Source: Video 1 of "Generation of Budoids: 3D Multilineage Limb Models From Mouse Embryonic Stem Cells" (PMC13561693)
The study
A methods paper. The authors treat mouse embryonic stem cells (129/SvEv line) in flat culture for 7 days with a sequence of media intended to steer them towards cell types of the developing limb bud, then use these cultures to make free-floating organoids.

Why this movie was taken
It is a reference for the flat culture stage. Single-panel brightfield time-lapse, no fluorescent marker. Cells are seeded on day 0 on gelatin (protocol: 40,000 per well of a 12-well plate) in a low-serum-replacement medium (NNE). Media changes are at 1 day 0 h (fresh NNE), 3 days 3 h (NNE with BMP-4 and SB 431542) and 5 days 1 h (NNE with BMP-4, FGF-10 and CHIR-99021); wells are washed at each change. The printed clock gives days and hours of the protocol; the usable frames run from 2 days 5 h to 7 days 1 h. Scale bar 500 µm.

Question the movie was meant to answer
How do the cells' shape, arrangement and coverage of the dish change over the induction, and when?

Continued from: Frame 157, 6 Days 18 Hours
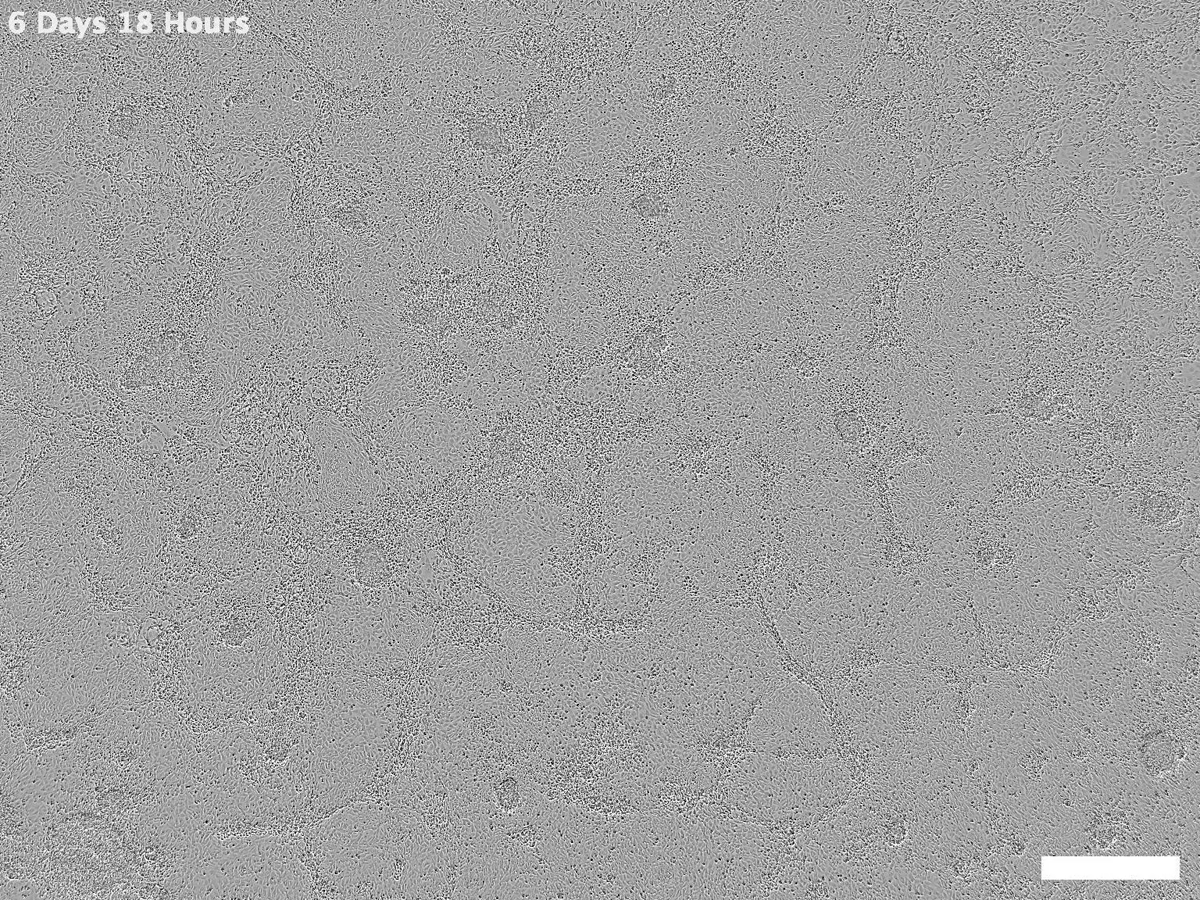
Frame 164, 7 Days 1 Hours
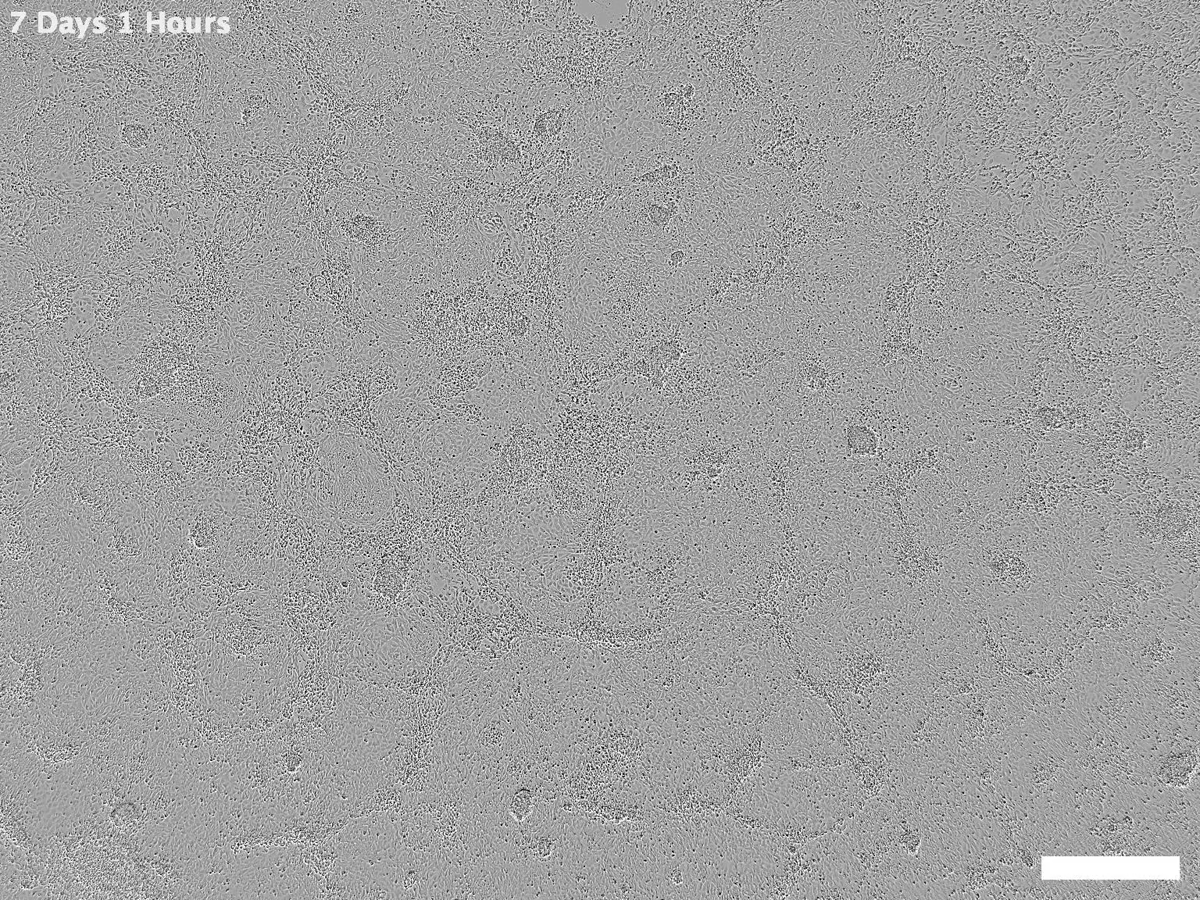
The culture ends as a continuous mosaic, and for most of this interval its polygonal domains and crowded bands barely change. Between 7 days 0 h and 1 h, however, many mounds abruptly become smaller or sharper-edged, including one right of centre and one near the lower-right edge, while others stay granular or fade. A wash is the likeliest trigger, though none is listed: the field shifts, dark bodies over the layer become fewer, and a small clear spot at the upper margin widens to more than 100 µm, much as holes opened at the day 5 wash. The time is also 48 h after that change, the interval used in this induction (PMC12662206). Rinsing could strip loose cells that masked the rims, and cortical contraction after disturbance could tighten cohesive cells this fast; refocusing could add to the effect. The mounds have therefore persisted as cohesive structures, which fits the cell-filled domes reported at day 7, but brightfield cannot establish limb-bud identity.

Two small, clear, ring-bordered areas beside the left-hand bands are sharp around 6 days 20 to 22 h. One loses its ring by 7 days 0 h and the other by 1 h, fitting small blisters that collapse. Apart from the opening at the margin, the sheet and bands remain attached, unlike the day 3 cords, so adhesion is still strong.

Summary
The culture's form probably reflects a balance between the cells' grip on gelatin, their adhesion to one another and actomyosin tension, with division and death changing cell number. In NNE alone, spread, spiky colonies (2 days 5 h) crowd and gain a little ground until about 2 days 11 h, then from about 2 days 13 h retract into narrow cords that fragment by 3 days 0 h. The wash at 3 days 3 h abruptly removes much of the weakly held mass, probably including many dying cells. About four to five hours after BMP-4 and SB 431542 arrive, the survivors begin to spread and their islands fuse, giving a nearly continuous polygonal sheet by 4 days 9 h and a confluent one by 5 days 0 h. That sheet mostly withstands the next wash: a few holes tear open and nearly close within about two hours. From about 5 days 6 h, under FGF-10 and CHIR-99021, it becomes smooth epithelial-like domains separated by crowded bands, with compact mounds whose rims sharpen and soften. This mosaic lasts to 7 days 1 h. The mounds fit the cell-filled domes, with a mesoderm-like core and an outer TP63-positive layer, reported for this induction (PMC12662206). Without markers or controls, this movie establishes neither cell identity nor the effect of each factor.

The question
The movie answers the question clearly for coverage and arrangement, and partly for individual cell shape. Coverage peaks near 72% of the field (2 days 11 h), falls to about half as colonies become cords (3 days 2 h), drops to about a third at the wash, then rises from about 3 days 7 to 8 h to confluence between 4 days 12 h and 5 days 0 h. Cells go from spiky, crowded colonies to flat, polygonal neighbours (4 days 9 h; clearest at 5 days 3 h). The last stage changes arrangement, not coverage: domains, bands and mounds are evident at 5 days 23 h and 7 days 1 h. Seeding lies before the usable frames, and overlying bodies and scale hide cell outlines and height.

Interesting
1. The sheet dewets before BMP-4, then rewets the dish. This could mean adhesion to gelatin fails temporarily as cells leave pluripotency, that medium is exhausted, or that dying cells weaken the sheet. I am confident of the reversal, not its cause. Refresh NNE at day 2, continue NNE without factors past day 3, and test blebbistatin, a caspase inhibitor or extra matrix coating.

2. The confluent layer sorts into domains and bands that mostly hold their place. Cells may differ in adhesion or tension, perhaps as distinct lineages, or loose cells may simply collect at borders. Pattern: fairly sure; sorting: moderately. Omit CHIR-99021 or FGF-10 separately, track labelled cells, and stain E-cadherin, vimentin and cleaved caspase-3.

3. Mounds compact from about 5 days 14 h, look softer by 6 days 18 h, and many sharpen at 7 days 0 to 1 h, probably at a wash. Either they contract when disturbed, or loose cells masked their rims until rinsed away; I cannot tell which. Confocal z-stacks with TP63 and mesoderm reporters, before and after a mock wash, would test this.

